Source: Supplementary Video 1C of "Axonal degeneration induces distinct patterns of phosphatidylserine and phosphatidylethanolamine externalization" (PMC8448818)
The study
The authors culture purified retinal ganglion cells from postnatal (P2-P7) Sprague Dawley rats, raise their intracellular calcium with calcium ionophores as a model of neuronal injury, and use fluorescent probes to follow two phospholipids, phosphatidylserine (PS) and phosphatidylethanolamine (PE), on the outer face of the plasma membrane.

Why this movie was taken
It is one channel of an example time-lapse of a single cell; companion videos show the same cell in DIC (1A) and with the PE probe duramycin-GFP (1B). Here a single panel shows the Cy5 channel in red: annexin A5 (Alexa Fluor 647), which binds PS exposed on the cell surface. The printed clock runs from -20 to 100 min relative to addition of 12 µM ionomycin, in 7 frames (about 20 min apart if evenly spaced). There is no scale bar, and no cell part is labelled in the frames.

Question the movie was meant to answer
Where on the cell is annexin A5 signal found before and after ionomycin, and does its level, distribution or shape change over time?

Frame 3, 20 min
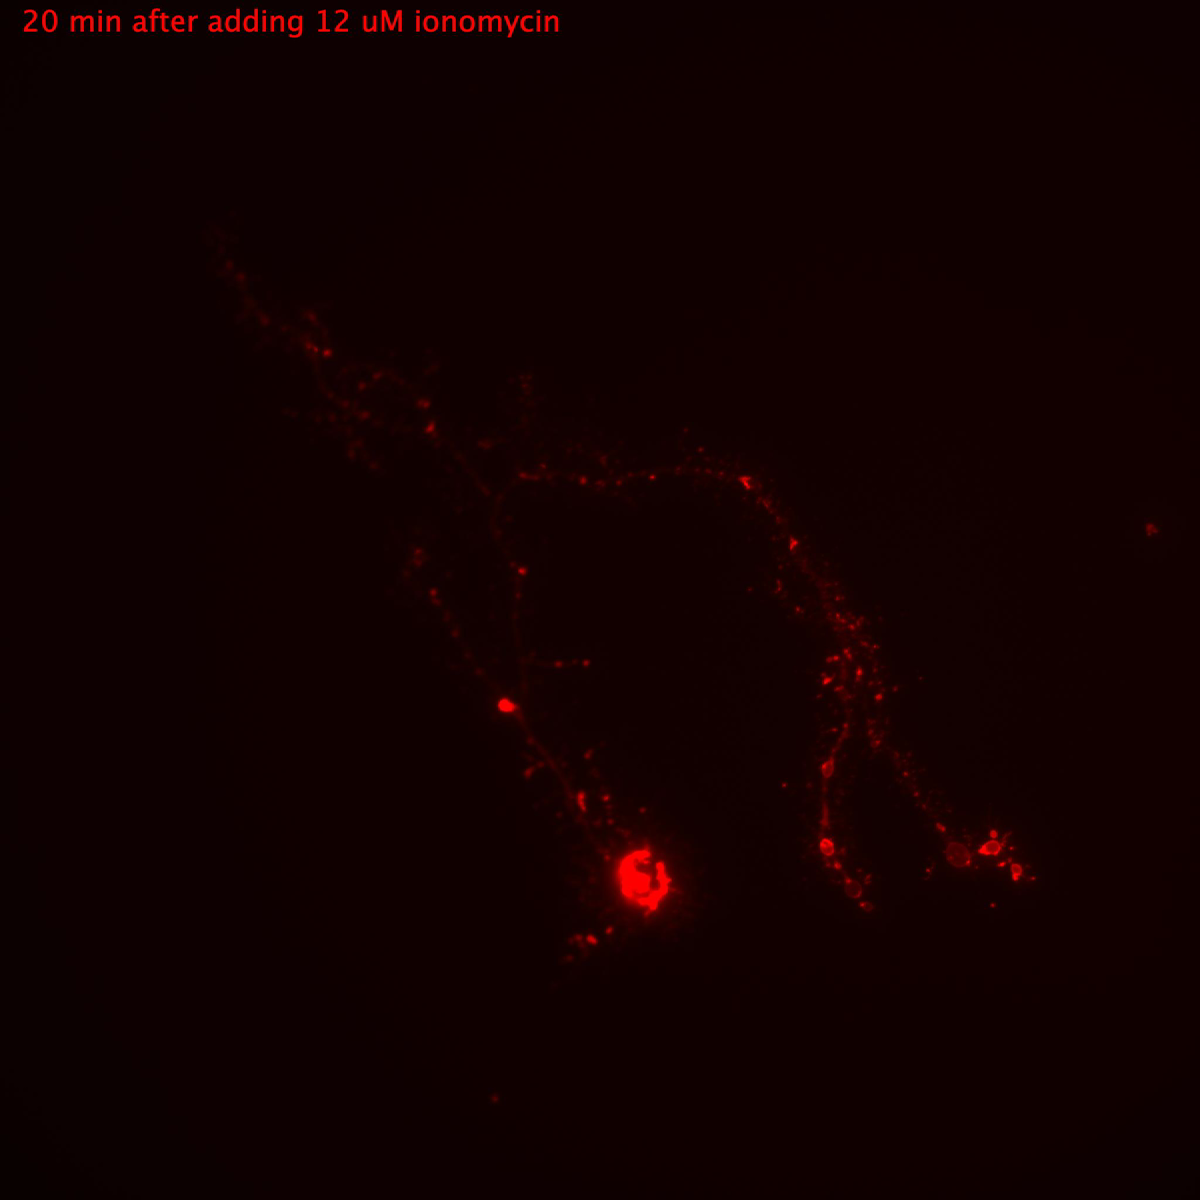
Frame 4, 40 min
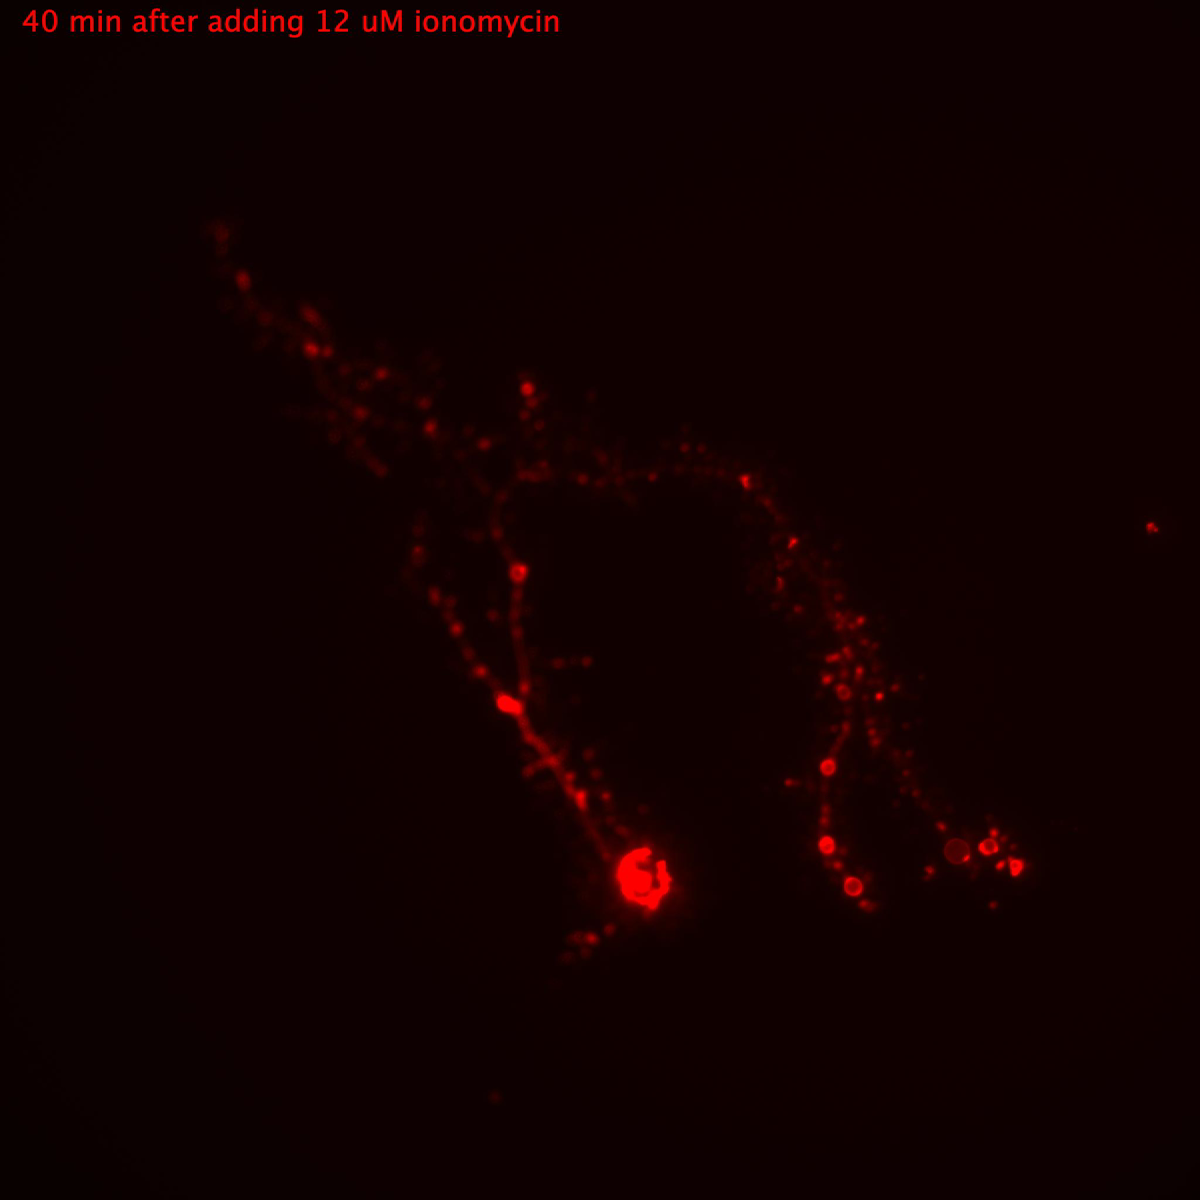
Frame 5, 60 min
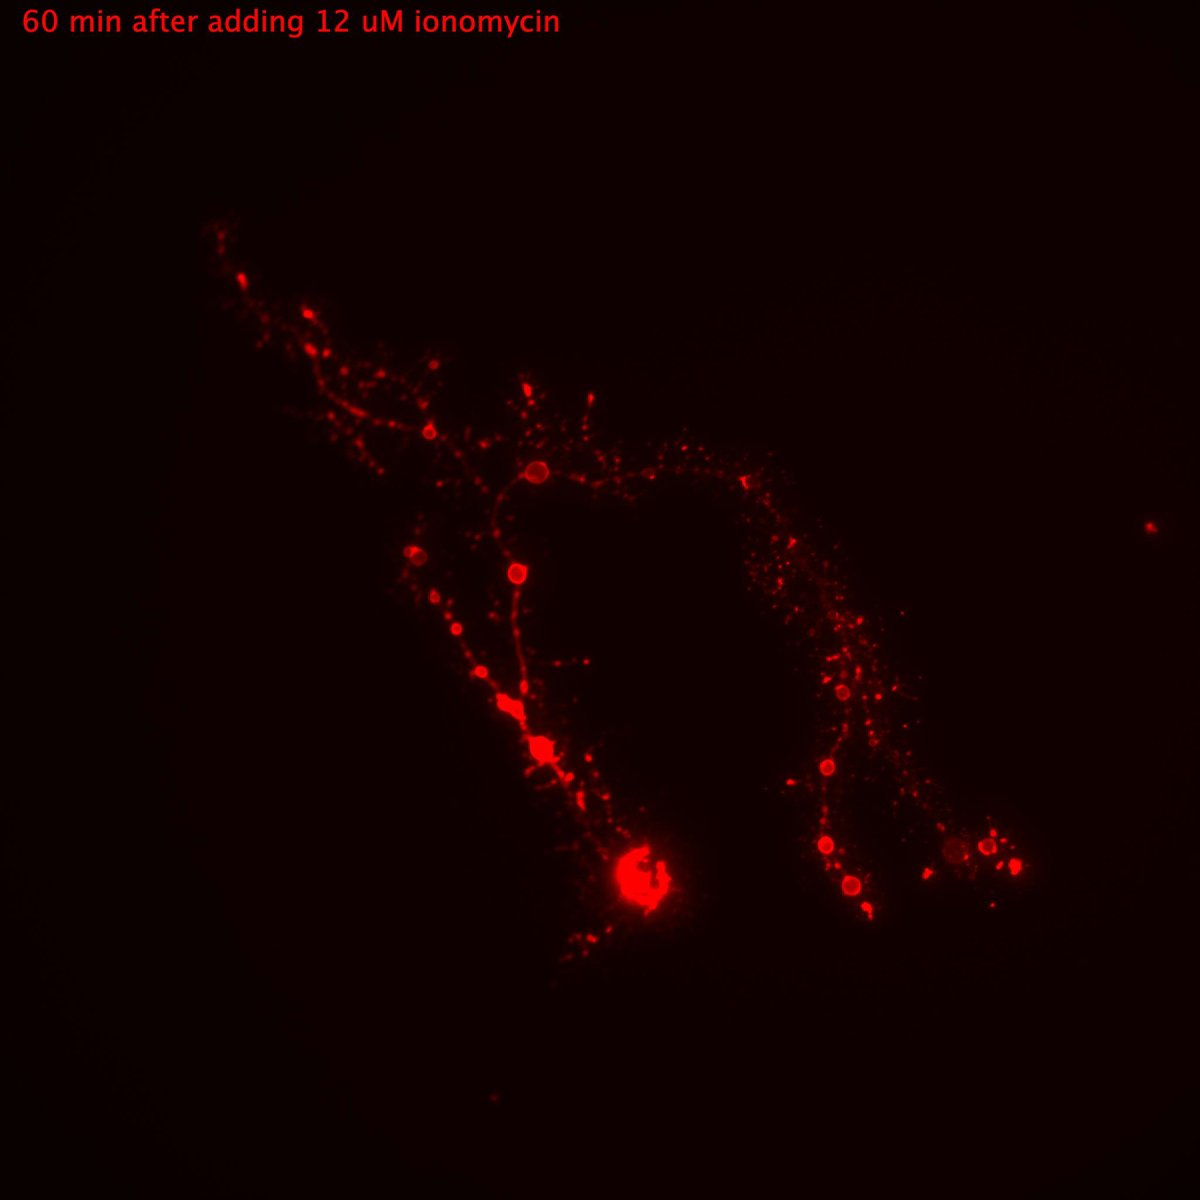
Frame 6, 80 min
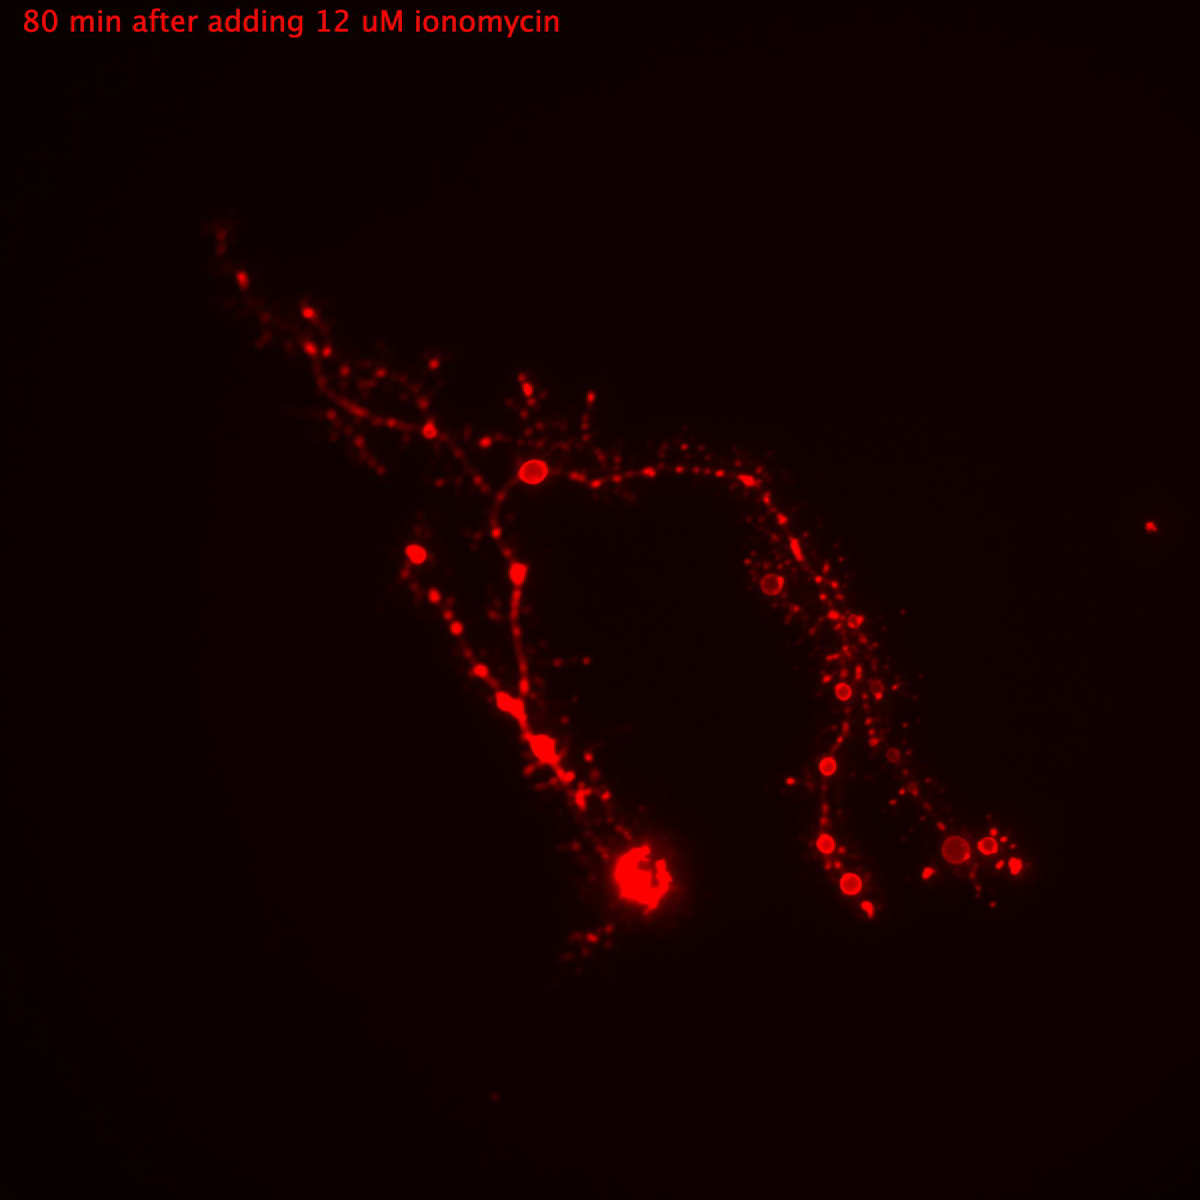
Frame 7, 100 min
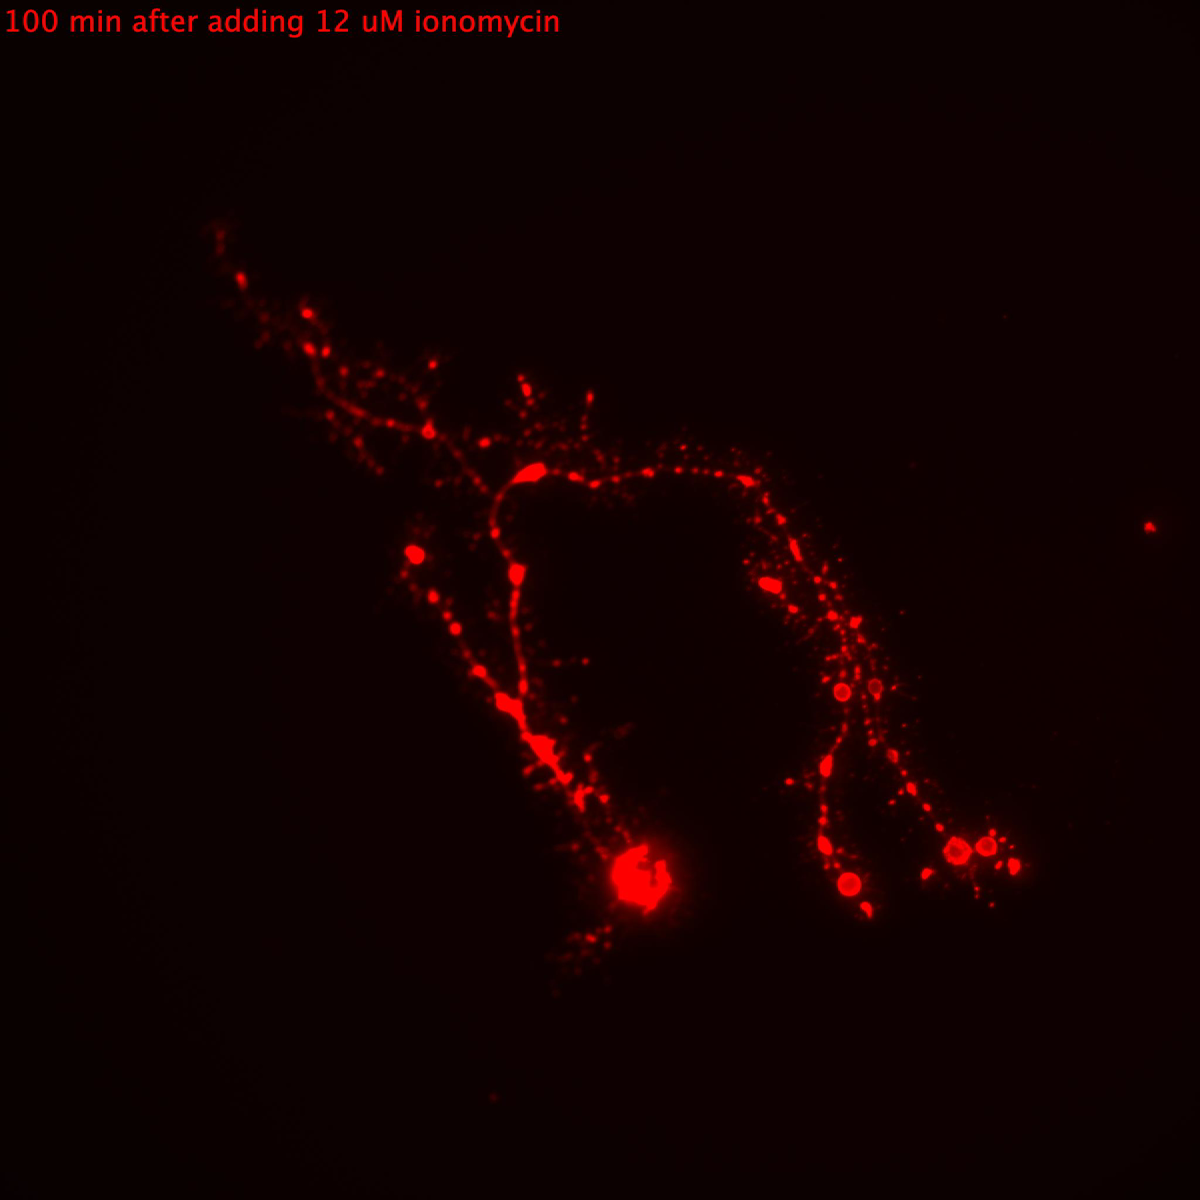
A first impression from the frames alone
One bleb stayed almost annexin-dark until it collapsed, while another gained a full PS rim first: two routes within one neurite. Seen: the bend bleb has a clear annexin rim at 60 min, a brighter one at 80 min, and is a solid spindle at 100 min. The descending arm shows no comparable rim at 40-60 min but has a bright solid spindle at 80 min. According to the notes, companion DIC shows a large round bleb there at 60 min. Known: scrambling gives a surface rim on a closed bleb, whereas rupture lets annexin reach inner-leaflet PS. Inference: the descending-arm bleb may have kept its PS asymmetry while swollen and then ruptured, so annexin-positive bodies late in injury may mix scrambled and ruptured membrane. Scrambling and deflation within the 20 min gap is the alternative.

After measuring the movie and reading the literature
Some nerve-fibre blebs swell before showing PS
In one calcium-overloaded nerve cell, 6 of 13 measured blebs were already swollen while their edge carried little of the death-signal lipid PS; 4 of those later lit up as rings while still round, and 2 were next seen collapsed and bright, so a different route for those 2 cannot be told from the same route sampled every 20 minutes.

The test that would settle the question, an impermeant dye imaged every few seconds, was not done in this experiment. What follows is timing in one cell, not cause.

The observation holds. DIC shows a smooth round bleb on the descending arm at 20-60 min and a shrivelled spindle from 80 min. Its annexin ring stays at 2-6 counts to 60 min, and no shift or radius lifts it above 8; positions without a bleb give up to 3 in the 60 min frame. At 80 min the collapsed body is bright. The bend bleb shows a ring of 99 at 60 min and 201 at 80 min, then collapses. Focus does not explain the contrast, since 60 min is the sharpest annexin frame, and detached debris gains only 29% while the bleb box doubles.

Thirteen blebs were followed. Six were swollen at 40 min with little annexin at their edge, four of which later gained rims while round. The other seven did not show this: six were labelled by 40 min and one was bright as soon as it swelled. So a dark swollen stage is real for some blebs but is not the rule, and the bend bleb's own dim stage rests on the least focused frame.

Two routes are not established. Six of eight collapsing blebs had a rim first, two of them for only one frame. In the interval when the descending bleb collapsed, annexin rose along the whole arm, including beads without visible collapse. The simplest reading is one sequence of variable timing, with the rim of this bleb falling between frames.

Rupture stays open. A breach would let annexin reach inner-leaflet PS and could spread it through the arm. It should also expose PE. Duramycin on this bleb rose 79%, like debris at 76%, which argues weakly against rupture, but the other unrimmed bleb rose 127%, and duramycin labels blebs poorly. Concentration of old label is unlikely, as the sum over the bleb rose at least fivefold.

The source paper already reports rims, collapse to uniformly stained beads and 3 of 220 PS-negative blebs, but does not order swelling and annexin for single blebs in text, figures or supplement. In other injury models, axonal spheroids rupture, and calcium, annexin and loss of integrity follow in that order. What remains is a modest single-cell timing note that needs faster imaging.

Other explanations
1. Rupture first, annexin reaching inner-leaflet PS (the reader's second route): about 30%. For: dark to collapsed in one interval in 2 of 8 collapsing blebs; arm-wide brightening in that interval; a ring would also appear if annexin lined the inside; axonal spheroids are known to rupture (PMC7508847). Against, weakly: duramycin on the bleb outside the patch rose 79%, about the same as detached debris (76%) and stub (92%), where access to PE-rich inner leaflet predicts a specific gain. The test is insensitive because duramycin labels these blebs poorly; the upper bleb rose 127%, more than debris, which goes the other way.
2. Collapse concentrates a faint existing label: about 5%. In a fixed disk holding the whole bleb, patch excluded, annexin went from 3,279 to at least 17,337 counts (5.3-fold). Redistribution alone would not raise the sum; spill of the patch, itself 11,156 to 20,697, could supply part. My earlier tenfold estimate was too high.
3. Focus, gain or offset artefact: about 5%. Against: constant offset, shift search, dark in the sharp frame, debris +29%. Display scaling and gamma are unknown.

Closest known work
Nearest: PMC8448818 (source, opened): same cell, probes, rim, collapse to a uniform bead and rare PS-negative blebs. Left as new: only the per-bleb order in this one cell (6 of 13 swollen before a rim, 2 next seen collapsed).
PMC8612704 (passages opened): calcium precedes annexin V by about 0.5 h; 3 kDa dextran enters fragmented, not swollen, axons. Same: delayed PS and a sealed swollen stage. Differs: SARM1 injury, whole axons.
PMC7508847 (passages opened): spheroids swell and rupture; 3, 10 and 70 kDa dextrans fill 64%, 33% and 12% by 90 min. Differs: axotomy; no annexin result in the passages returned.
PMC12150055 (passages opened): annexin on axonal blebs of SARM1-stressed axons, no swell-before-PS order seen.
PMC6214901 (passages opened): dextran used to exclude probe entry, so the reader's concern is already recognised.
PMC12595458 (passages opened): TMEM16F prefers PS over PE.
PMC3411662 (search opening only): annexin binding after permeabilisation. PMC12088411 (lipid asymmetry loss facilitates blebbing) could not be opened.

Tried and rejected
Misregistration and radius error; defocus; global gain (debris); concentration by collapse. Duramycin as rupture reporter: inconclusive. Median ring values on puncta-rich neurite are inflated, so the lower quartile was adopted; on that measure the upper bleb reaches 43 at 80 min in the shift search, so its label is not strictly rimless after collapse. An early null region overlapped labelled structures and was replaced. The earlier claim of a common dark stage was narrowed to 6 of 13. Searches for annexin timed against swelling in single ionophore blebs found none, in the open collection only.

